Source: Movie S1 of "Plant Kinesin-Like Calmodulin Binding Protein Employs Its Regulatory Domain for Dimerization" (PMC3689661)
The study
The authors examine the C-terminal regulatory domain of KCBP (kinesin-like calmodulin binding protein), a Kinesin-14 motor from Arabidopsis. They use purified fragments of the protein in structural, biochemical, microtubule bundling and motility tests.

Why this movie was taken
It is one of two motility movies comparing KCBP fragments. This one uses KCBP (amino acids 876-1261), which has the motor head and the C-terminal regulatory domain but lacks the predicted N-terminal dimerization domain. It is a gliding assay with purified proteins and no cells: motors are attached to the surface of a flow cell through an antibody, then microtubules and 1 mM ATP are added. The bright rods are labelled microtubules, polarity-marked so that the minus end is brighter; the motors are not visible. Single grey-scale field, one image every 10 s for 10 min (61 frames). No scale bar or clock is printed and the scale is not given.

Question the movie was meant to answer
Do microtubules move on a surface coated with this fragment, and if so, in what manner and in which direction relative to their bright ends?

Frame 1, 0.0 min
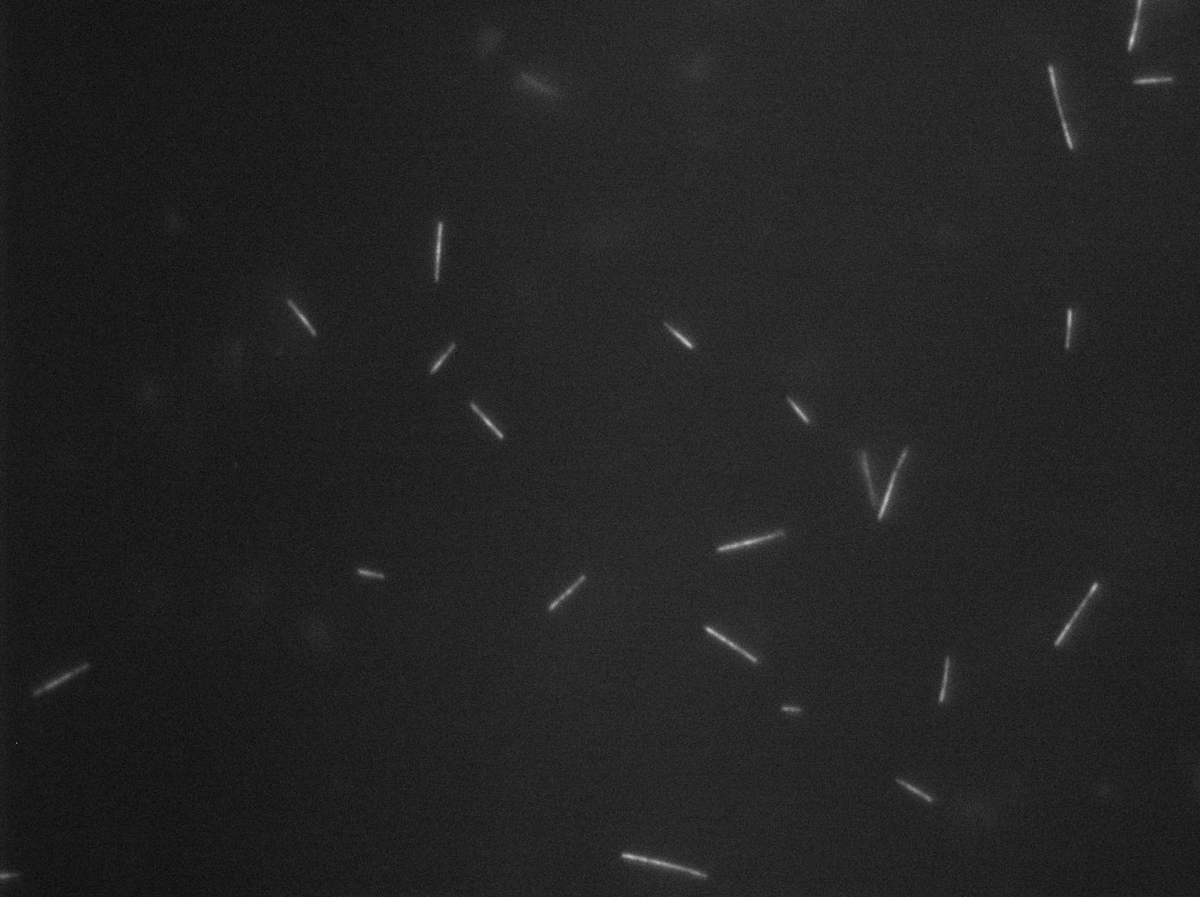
Each rod is a microtubule, a polar tubulin polymer lying on an unseen layer of antibody-held KCBP motor fragments. KCBP belongs to the Kinesin-14 family, whose members typically step toward the minus end, using ATP hydrolysis to cycle between tight and weak binding. With the motor anchored, that stepping should push the filament the other way, so it would glide plus end first with its brighter minus end trailing.

This fragment keeps the motor head and the C-terminal regulatory domain, which in the full-length protein is where calcium-dependent regulation by calmodulin acts, but it lacks the predicted dimerization domain. The experiment therefore asks whether heads without that domain can still move a microtubule together, and whether they do so steadily, in bursts or not at all.

At the start, about twenty microtubules of mixed length lie singly and in random directions, with no bundles. Most are sharp from end to end, so they are held close to the surface, presumably by motors; a few blurred ones are probably still in solution or only partly attached. Some are visibly brighter toward one end, but many polarity marks are too weak to read. A single frame cannot separate active gliding from passive attachment.

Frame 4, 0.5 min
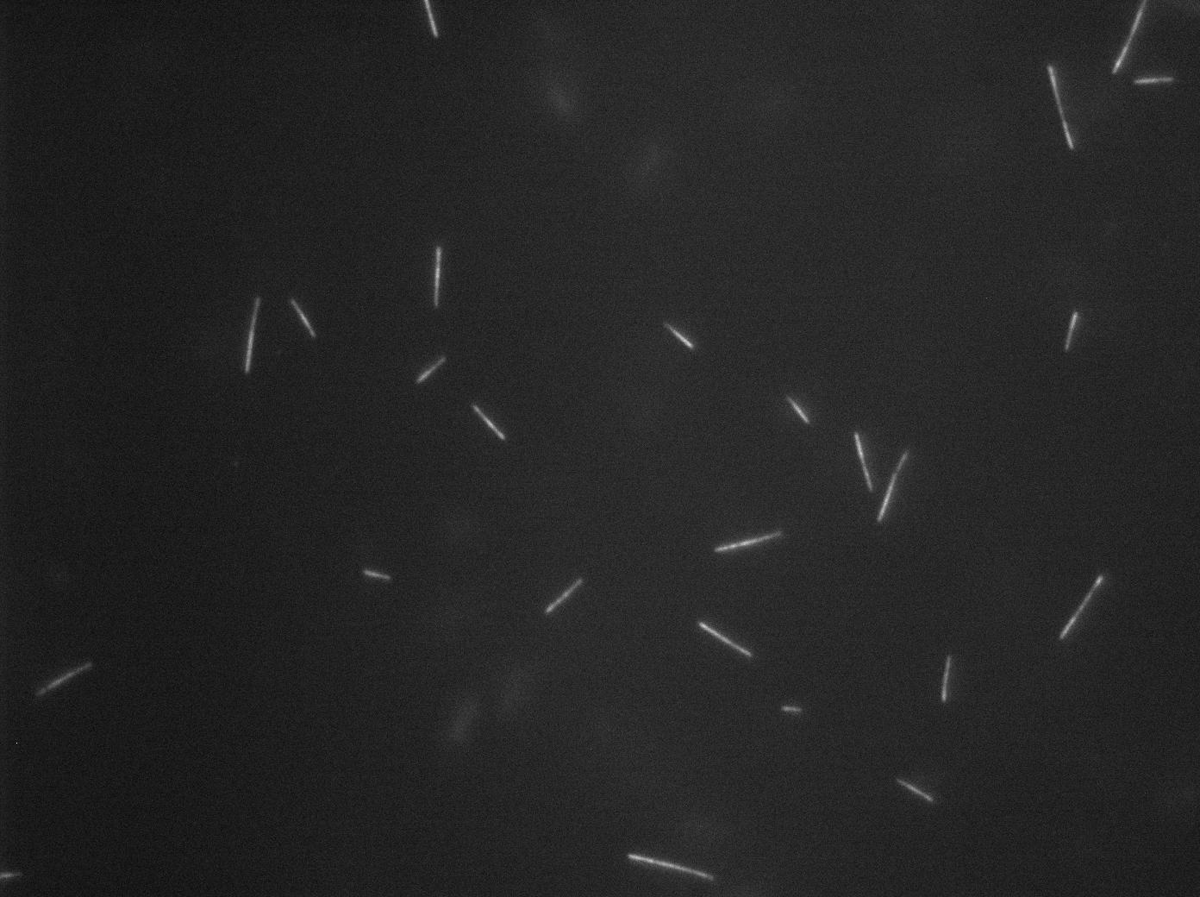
The motor-coated surface holds microtubules but does not yet carry them in steady gliding. Most shifts run along the filament's own length, and their pattern differs from one filament to the next. Several filaments slide a fraction of their length and then return within 10-20 s. Others stay put, and only a few make net progress, notably an upright one left of centre, which moves about a third of its length, and a short one below it. Their brightness marks disagree: the upright one advances with its brighter end trailing, as minus-end-directed motors would produce, but the short one advances with its brighter end leading. Reversals and mixed polarity fit thermal sliding on weakly bound heads better than sustained stepping, although a small net drive cannot be excluded. Such heads probably act singly, so each contributes only a brief pull.

A short filament on the right swivels about one end, as expected if very few motors hold it. The blurred member of the V-shaped pair sharpens as it settles onto the surface, then slides away from its neighbour. Another longer filament lands on the left and soon shifts lengthwise, while a tiny fragment appears and is gone by the end, so binding is reversible.

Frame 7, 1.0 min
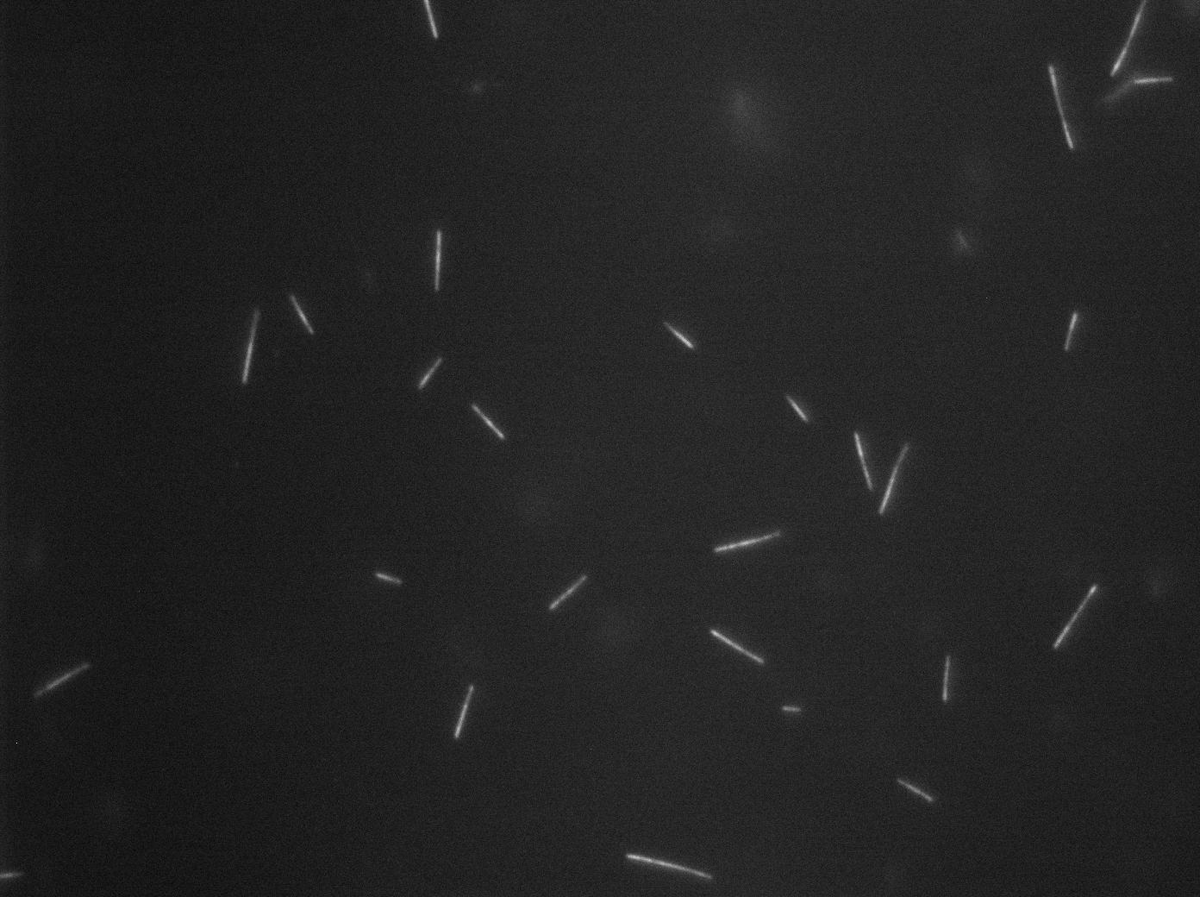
The attached microtubules are still held loosely and only intermittently displaced, so the heads are not producing shared, continuous gliding. The upright filament left of centre gives back most of its first advance, now moving with its brighter end leading, so its earlier run was not sustained stepping. One left-hand filament slides up, then down past its starting point, and another, nearer the centre, shifts lengthwise and is back within 20 s. That fits diffusion along weakly bound heads. A few others keep one direction, including one below centre and the right arm of the V. Both move with their brighter ends trailing, as minus-end-directed motors would produce, but their steps are uneven and no larger than those of the reversing filaments, so motor drive is possible but unproven.

Surface capture is clearer. A blurred microtubule low in the field has probably landed: a sharp filament appears there by 0.7 min and stays. At upper right, another arrives, swings about the end nearest its neighbours, then blurs as its free part lifts, suggesting only one or a few attachments near that end. The short left-of-centre filament also swivels.

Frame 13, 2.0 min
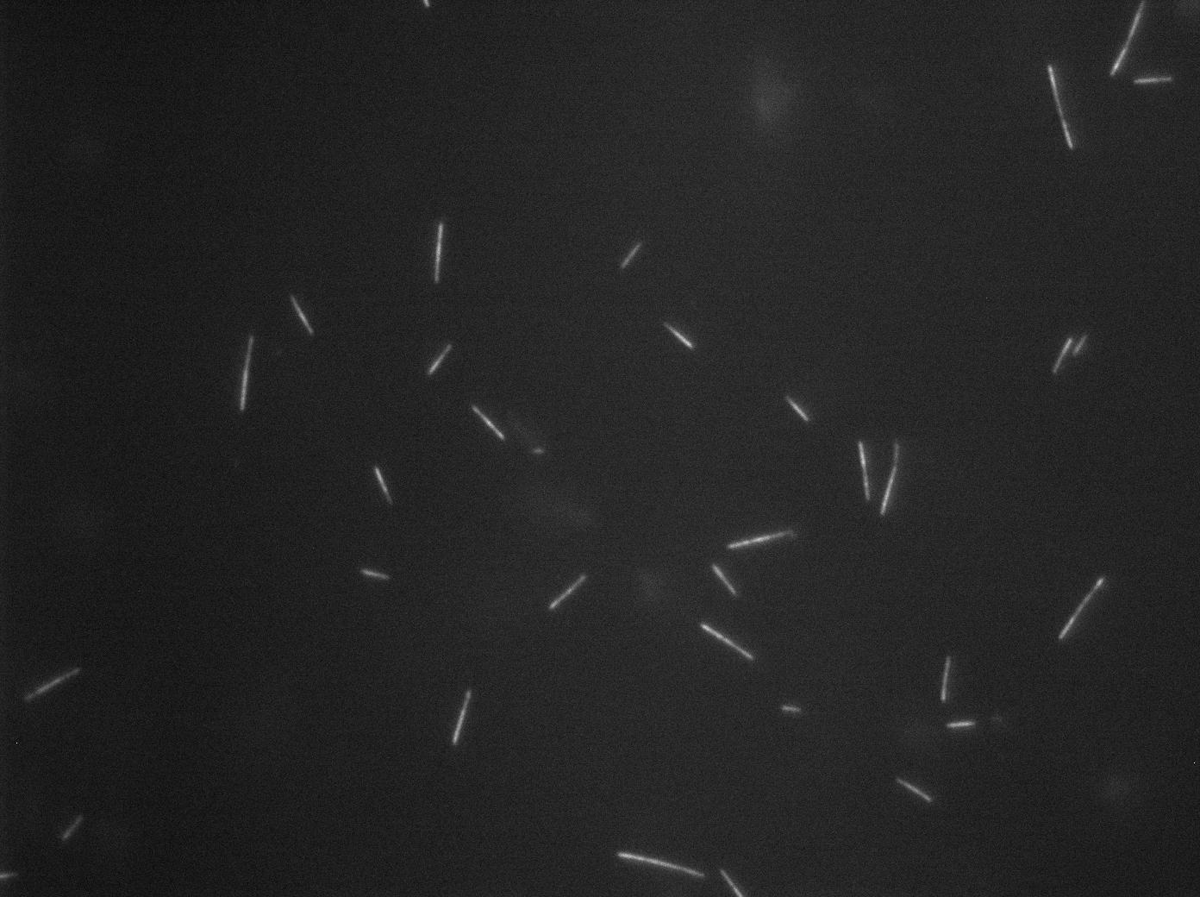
The motor layer is still collecting microtubules faster than it loses them, while those already attached keep shuttling along their own axes. About eight new filaments, mostly short, land in this minute, several of them between 1.7 and 1.8 min. One tiny fragment beside the V binds for only two frames, so capture remains reversible.

The below-centre filament that seemed to hold one direction slides out, returns to its start by 1.7 min, then goes out again, which weakens the case for drive there. Two others left of centre shift out and are back within about 30 s. The left-hand filament slips down over about 20 s and then stalls, while the upright one creeps back to where it began the movie. Weak, short-lived attachments with mostly diffusive sliding still fit best, though a small motor bias is possible.

At upper right, the swinging arrival detaches by 1.2 min, so the grip at its one end failed within about 30 s of landing. The three filaments around it stay sharp and still, probably held by more heads or by heads that do not cycle.

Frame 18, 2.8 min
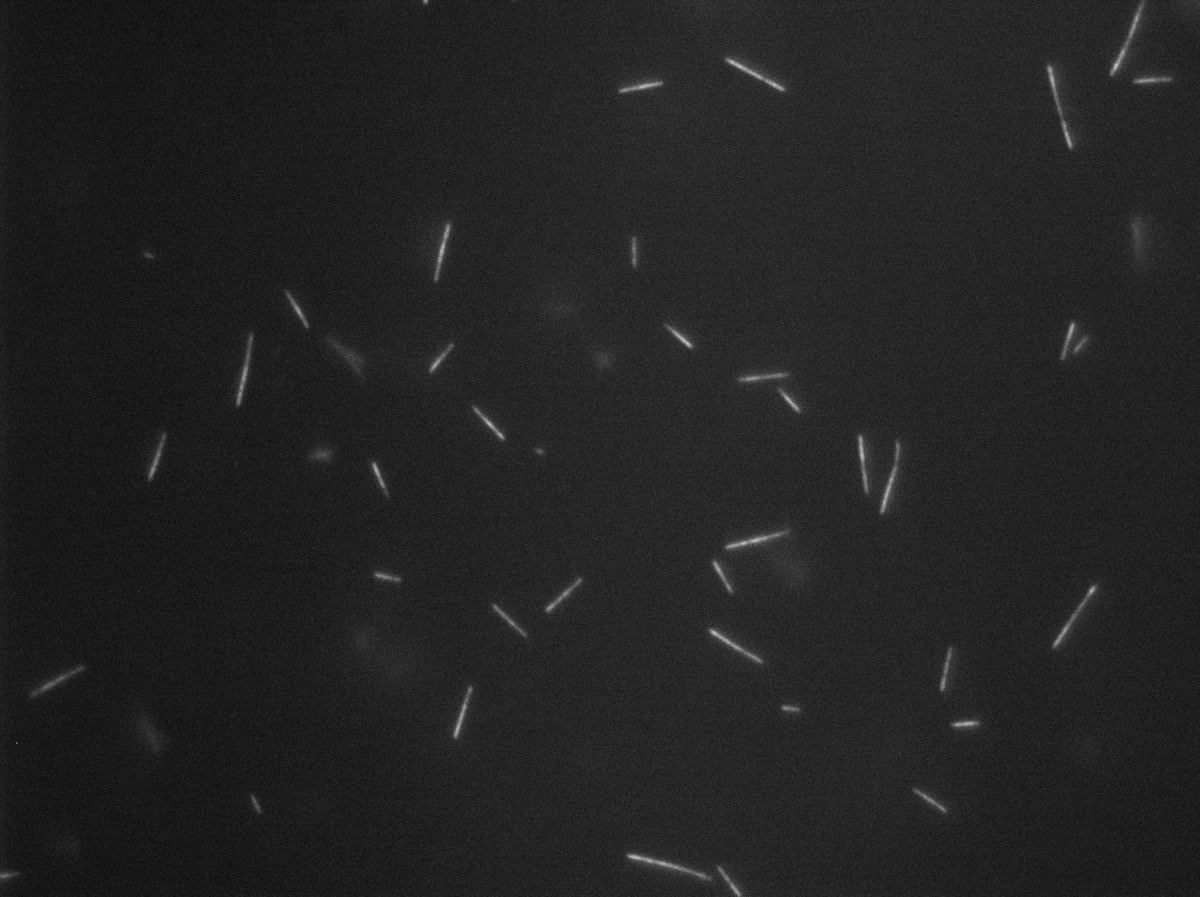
The motor layer keeps capturing microtubules, but lengthwise movement remains uneven and often reverses. Six short to mid-length filaments land at well-separated sites, roughly one per 10 s. The swivelling short one at lower left is gone by 2.8 min, so weakly held filaments are still lost.

Tethering strength clearly varies. A short filament above centre rocks about nearly the same point, and the one just above the below-centre filament changes angle too, which suggests one or very few attachments each. The upright left-of-centre filament tilts about its lower end. The upper-right group hardly moves, probably held by more heads or by non-cycling ones.

The below-centre filament slips back, then jumps forward, and a short left-hand one sits still before shifting about half its length in the last 10 s. A far-right filament drifts one way with its apparently brighter tip trailing, as minus-end-directed motors would produce, but one short drift with an uncertain mark cannot exclude diffusion.

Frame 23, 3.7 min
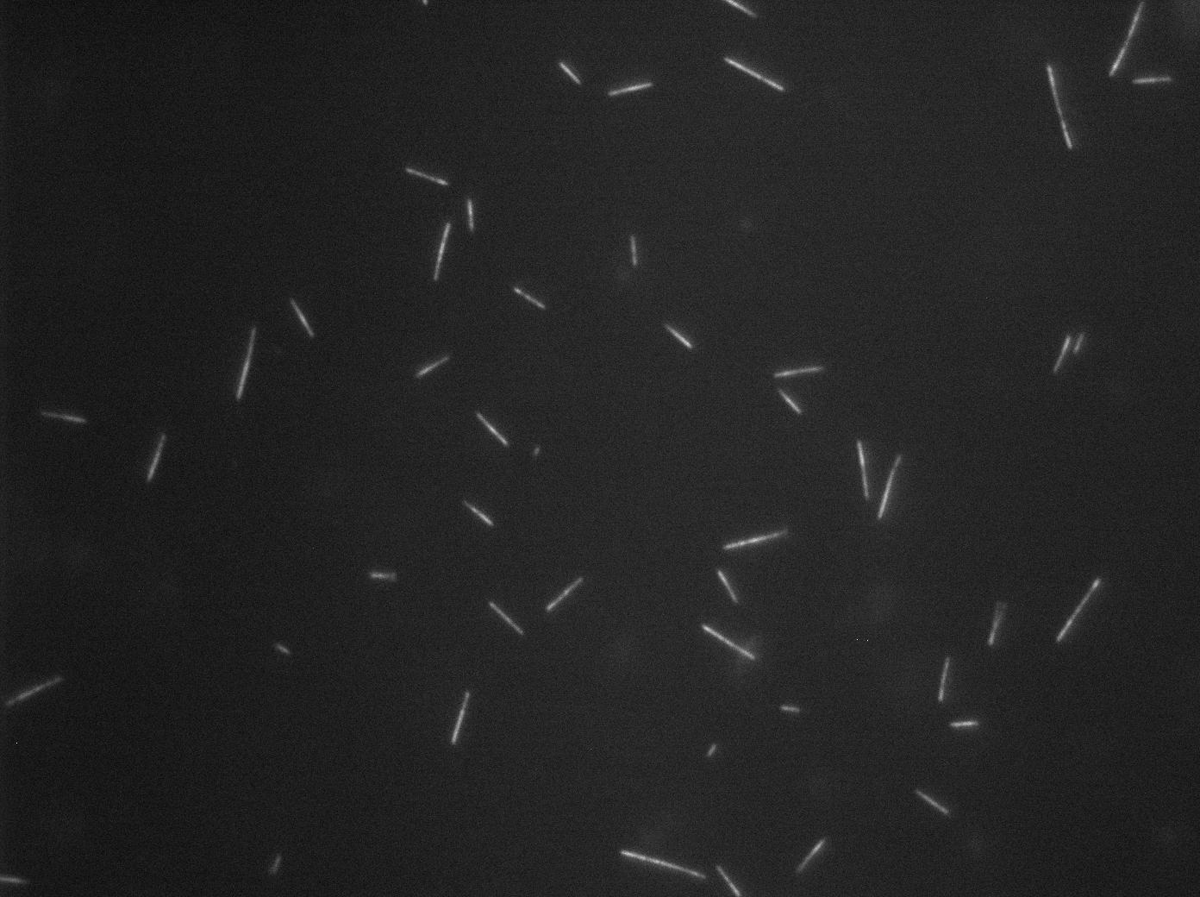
The motor layer gains microtubules much faster than it loses them, but still does not drive the attached ones in common, steady gliding. About twelve mostly short filaments appear over 50 s, three of them together in the upper part of the field in the last 10 s, while about three are lost. Release of one left-of-centre filament by 3.5 min shows that even established attachments can fail.

One filament right of centre advances roughly two-thirds of its length, with uneven steps and one small backward slip. This is the best candidate here for motor-driven bias, though diffusion remains possible and its polarity cannot be read confidently. The below-centre filament slides out and then partly returns. The lower-left one barely moves until a final jump, and the far-right one fails to continue its earlier drift, which weakens the case for drive there.

A new central arrival lands, turns within 10-20 s and then holds its angle, probably as more heads engage. Its short neighbour to the left also turns, and the one above centre keeps rocking, as expected with few tethers.

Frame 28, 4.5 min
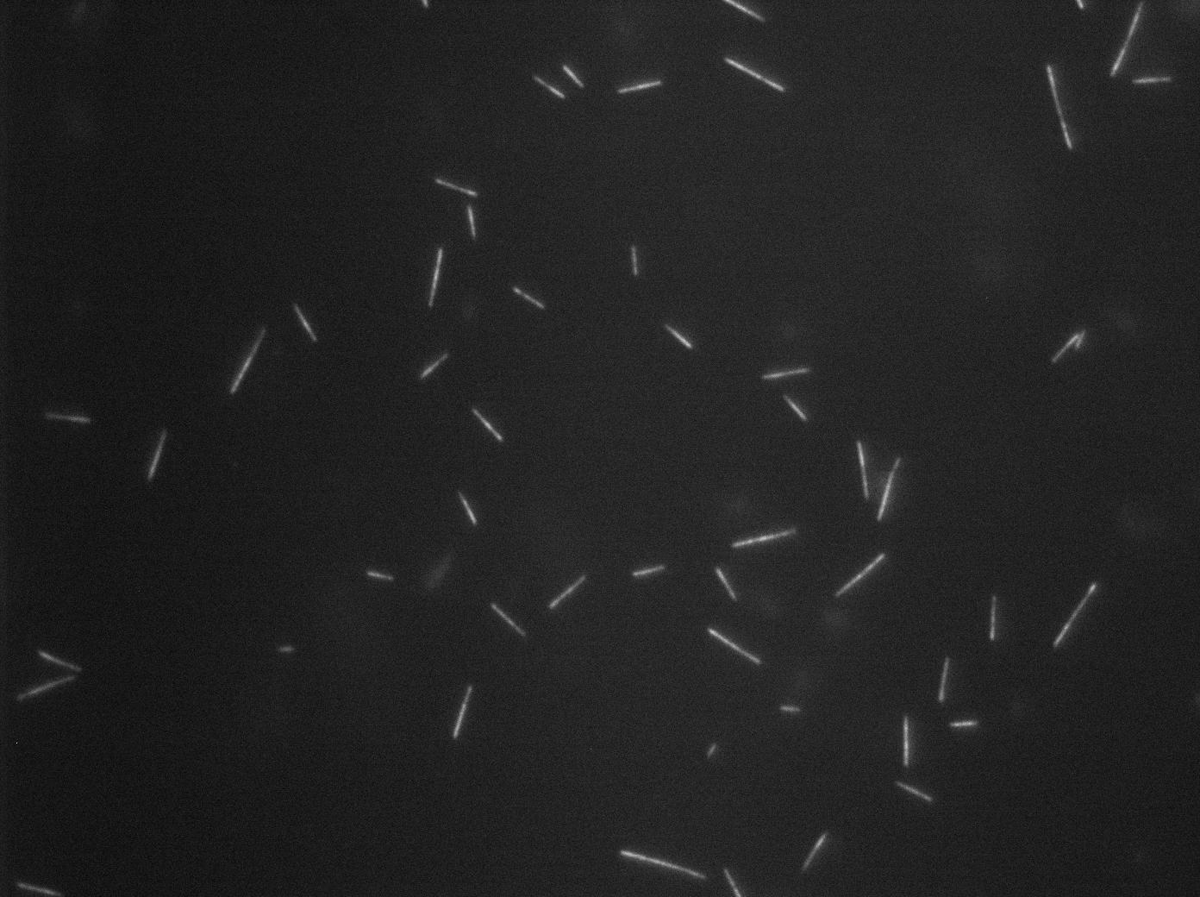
The motor layer still gains microtubules faster than it loses them, and attached ones still show no shared, steady glide. Six appear, most within 30 s. The longer one below the V is a blur at 3.8 min and lies sharp and nearly still from 4.0 min, a capture followed by quick flattening. A short right-hand filament, blurred at one end at 3.7 min, also sharpens and turns upright, probably as more heads grip its loose end. Two tiny fragments are lost, as expected when few heads can reach a filament.

One upper-left filament moves more than half its length, mostly in one early step and a later one, and the filament below it slides about 20 s and then stalls. The below-centre filament and another left of centre instead go out and come back. Diffusion with at most a weak motor bias still fits.

At far right, a filament swings until it touches its tiny neighbour, and two tips nearly meet at lower left. Neither pair aligns, so these contacts show no bundling.

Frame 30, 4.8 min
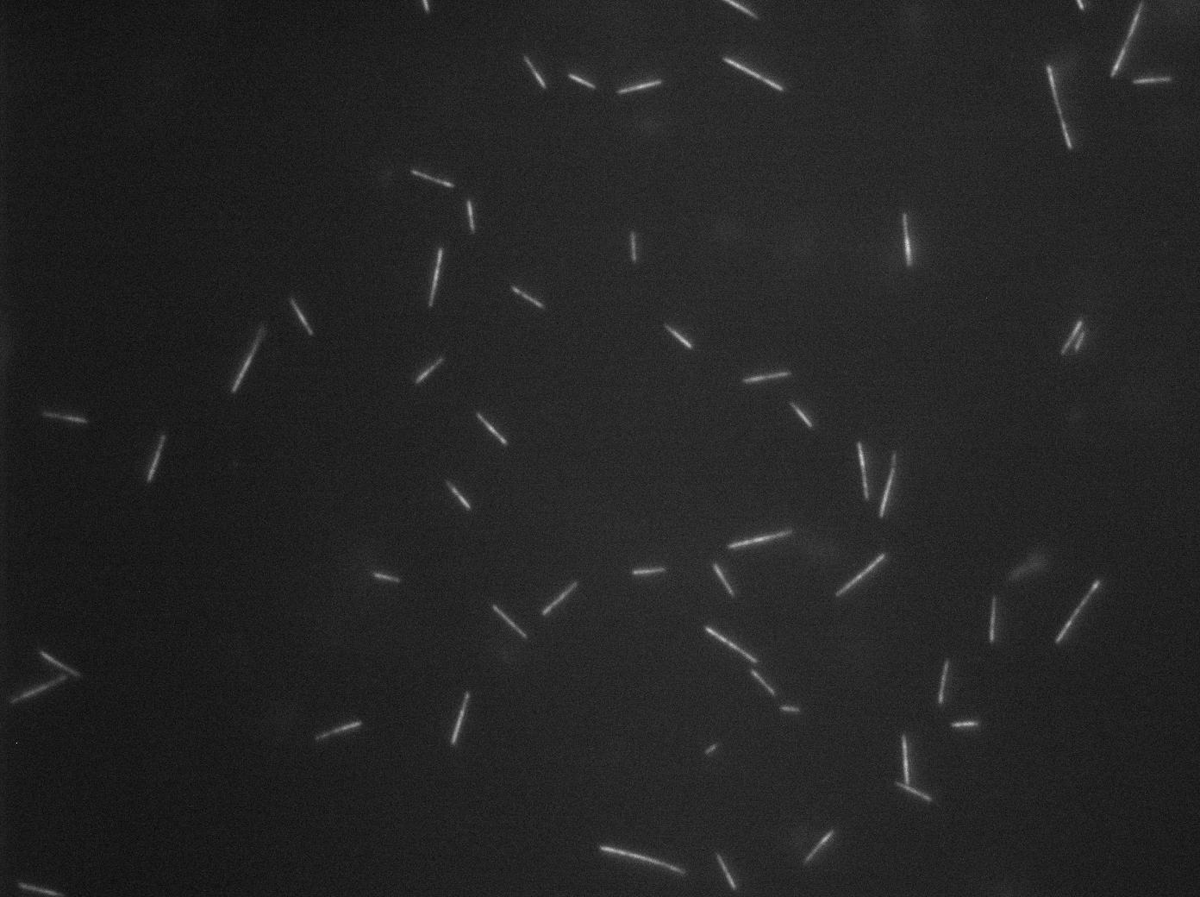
The surface-held heads still restrain microtubules weakly and let them slip in short, separate bursts, and two of the clearest are returns. The upper-left filament slides back by nearly half its length and so gives up most of its earlier advance, and the right-of-centre one gives back about a third of its length, undoing much of its earlier run. The longest one at the bottom moves by about a fifth. Each slip comes almost entirely in the last 10 s. The upper-right group stays put, so this is not stage drift. These returns count against sustained stepping for the filaments that had looked driven. One lower-right filament slides the same way in both intervals until its tip meets the oblique filament below. Motor drive could do this, but so could diffusion over 20 s.

Three microtubules land and stay. Two of them, at upper right of centre and lower left, turn markedly after arriving, probably on very few attachments. Another touches the long upper-right filament and is gone 10 s later, and a tiny fragment is lost.

The paired short filaments at the top keep swivelling. At far right, the swinging filament now lies nearly parallel to its tiny neighbour. That is the first hint of alignment, but chance rotation explains it as well as cross-linking.

